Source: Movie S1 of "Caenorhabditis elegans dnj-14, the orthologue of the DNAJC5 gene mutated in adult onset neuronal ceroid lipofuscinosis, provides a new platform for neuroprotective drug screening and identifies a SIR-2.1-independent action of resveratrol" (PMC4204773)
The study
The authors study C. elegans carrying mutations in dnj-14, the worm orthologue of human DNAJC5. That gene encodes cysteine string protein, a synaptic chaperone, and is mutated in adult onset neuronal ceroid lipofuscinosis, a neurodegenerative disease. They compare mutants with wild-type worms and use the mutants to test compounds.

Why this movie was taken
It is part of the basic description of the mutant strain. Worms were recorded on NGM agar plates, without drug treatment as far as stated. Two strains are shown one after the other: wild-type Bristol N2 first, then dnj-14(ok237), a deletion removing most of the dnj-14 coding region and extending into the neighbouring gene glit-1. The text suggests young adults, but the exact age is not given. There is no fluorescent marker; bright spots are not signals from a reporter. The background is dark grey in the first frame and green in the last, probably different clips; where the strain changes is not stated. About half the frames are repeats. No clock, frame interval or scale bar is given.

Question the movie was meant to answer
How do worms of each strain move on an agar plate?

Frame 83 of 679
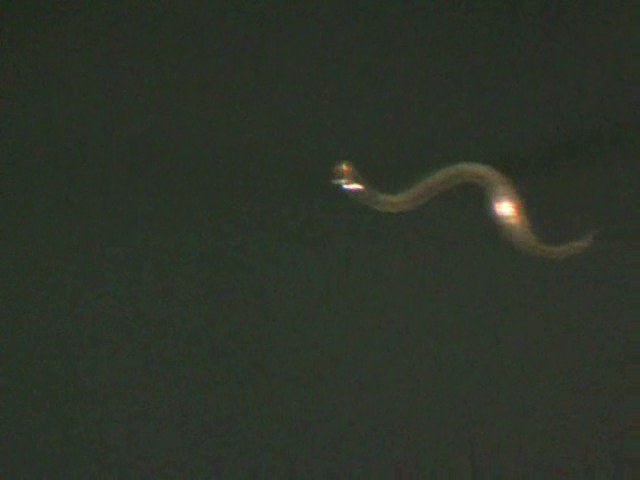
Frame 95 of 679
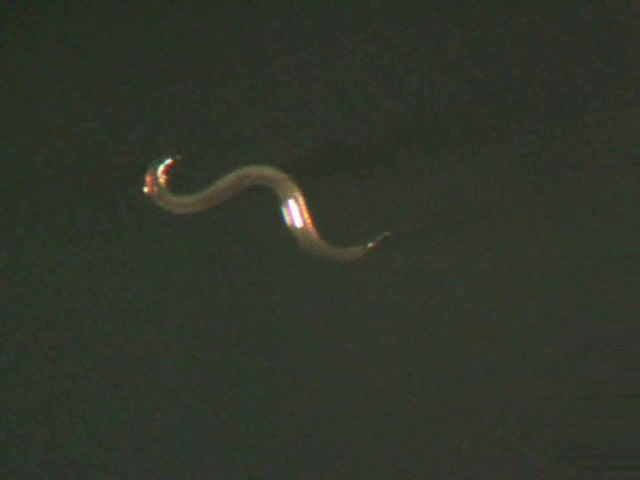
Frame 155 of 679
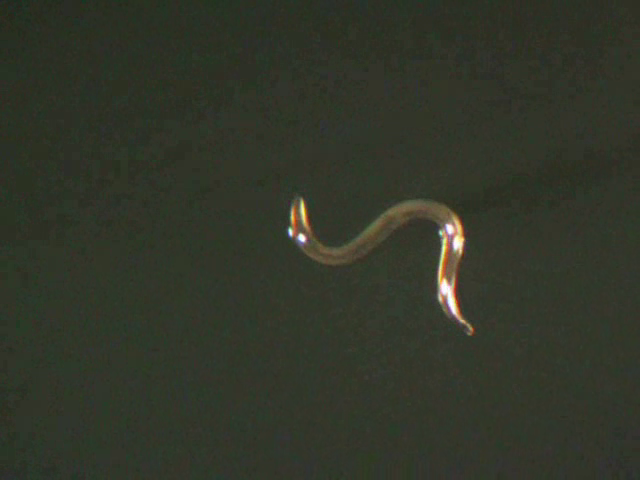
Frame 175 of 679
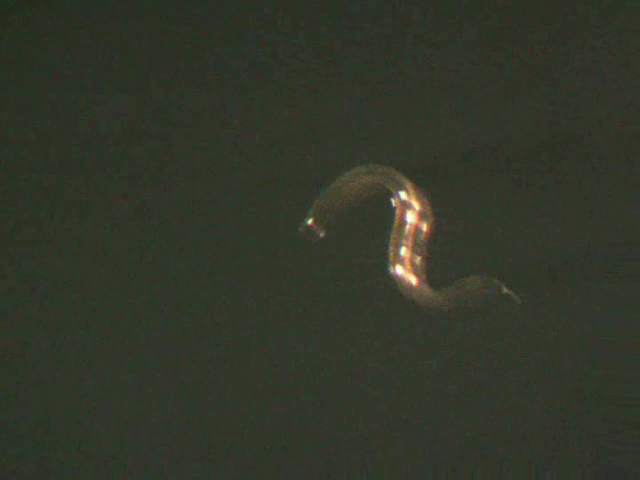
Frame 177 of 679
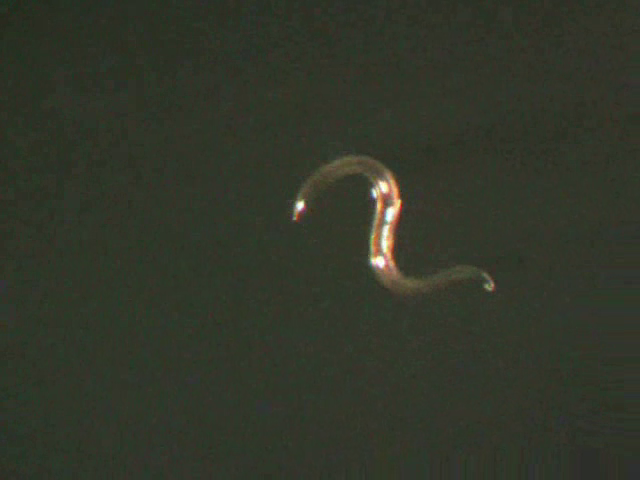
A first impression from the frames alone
Both worms spend about half or more of their clips in reverse, the opposite of usual crawling. Seen: the presumed N2 worm backs up from about 33-79 and again from about 95 to 203 or slightly later, roughly half of its clip. The mutant backs up from about 365-457 and again from about 557 to the end, more than half of its clip. Its forward runs (311-349, about 485-550) are short. Established: undisturbed C. elegans crawl forward most of the time, with brief reversals. Inference: both animals may be in an aroused or local-search state (recent transfer, light, vibration, no visible lawn), or the clips may be unrepresentative. The bias appears in both strains, so dnj-14 loss is not needed to explain it. It limits the movie as a baseline for forward speed. A consistent head-tail error would also produce it, but the repeatedly blunter head and whip-like tail argue against that.

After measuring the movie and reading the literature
Both filmed worms crawl backwards over half the time
In this short demonstration film the one normal worm and the one mutant worm each spend a little over half of their clip crawling tail-first in a few long bouts; backing up is ordinary worm behaviour, but why it fills so much of these two clips cannot be told from the film.

What could not be tested comes first. Why these worms back up so much needs the food state, the time since transfer, a clock and many animals; the movie gives one worm per strain and none of the rest.

What is seen is firm. A worm crawls by passing bends along its body: head to tail going forward, tail to head backing up. This direction, measured along the body, does not depend on the plate being moved. The wild-type worm backs up from about frame 33 to 85 and from 101 to about 215, then makes a deep turn and leaves forward. The mutant backs up from about 361 to 465 and from 555 to the end. Thus 2 of 2 worms spend more than half of their clip backward, about 53% and 61%, in four bouts. The reader's second wild-type bout in fact runs slightly longer than stated.

The main risk is a head-tail error. In the wild type the head is wider in 101 of 117 frames. The mutant evidence is mixed: tip width fails (72 of 145), and single-frame brightness patterns favour the assigned head in 100 of 139 frames. The pooled pattern matches the wild type at 0.93 as assigned and 0.14 flipped, the body behind the head is wider in 85 of 121 frames, and close views show a whip tail and a blunt swinging head. I leave about 5% for an error there.

The reader's idea of arousal or local search is plausible but untested. Reversals mark off-food search, and wild-type worms reverse more without a lawn. Against simple chance, published means are only about 3-6% of frames, although that study flipped tracks that were mostly backward. Visible plate movement directly precedes only 1 of 4 bouts; unseen vibration or light is not excluded. Because both worms show it, loss of dnj-14 is not needed, but one worm per strain cannot compare strains.

The source paper uses the movie only to show superficially normal crawling. None of its five main figures plots crawling direction, and Fig. S4 concerns touch. The nearest opened work, PMC4814519, measures the same quantity in many wild-type worms. Reversals themselves are well known, so nothing new remains except a caution: these two clips are a poor baseline for forward speed unless backward stretches are separated.

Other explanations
1. Head-tail error: N2 about 1%, mutant about 5%. For: mutant tip width undecided (72 of 145); 39 of 139 frames vote for the flip. Against: pooled profile 0.93 vs 0.14, 85 of 121 at 10-25% of length, whip tail and blunt swinging head.
2. Visible plate movement as the main trigger: about 8%. For: 1 of 4 starts (101) follows a pan ending about 97. Against: 3 of 4 starts do not follow a pan. Vibration, light or touch without a picture shift is untested and stays in the best explanation.
3. Clip played backwards: about 2%. Against, by inference: N2 shows backward, deep turn, forward exit, the usual order. No direct test was possible.
4. dnj-14 effect: about 3%. N2 shows nearly the same share (53% vs 61%), n = 1 per strain, so no strain comparison is possible either way.
5. Lasting unusual backward state: about 3%.
Remainder: unknown.

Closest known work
Nearest opened: PMC4814519 (passages): share of frames in reversal for N2 on agar, 2.90% with and 5.88% without a lawn. Same: time backward in intact N2. Differs: many worms, much lower means, and tracks over half negative were flipped as possible head-tail errors, so worms like these would be recoded.
PMC6944407 (opened passages): off-food local search is described as largely marked by reversal frequency; counts per 5 min, not time share.
PMC5780044 (opened passages): predominantly backward crawling after neuron ablation, not in intact worms.
PMC10196665 (opened passages): later dnj-14 mutants, thrashing, food race, touch. PMC10997724 (opened passages): food race; no reversal data found.
PMC3750945 (not opened, abstract): plate tap evokes brief backward crawling.
Left as new: nothing beyond the share in these two clips.

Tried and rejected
Mutant tip width as a head marker: uninformative. Per-frame brightness vote: supports the assigned head only in 100 of 139 frames, weaker than the pooled profile suggested. Reversals locked to plate pans: 1 of 4 starts. Automatic centreline in 237-291 (self-contact) and 303-389 (title) failed, seen as false body lengths; replaced by area and skeleton-length measures. Brightest-spot check of plate stillness under the title jumped between two bright spots, so it shows only that each spot stayed within a few pixels. No seconds are given: no clock.

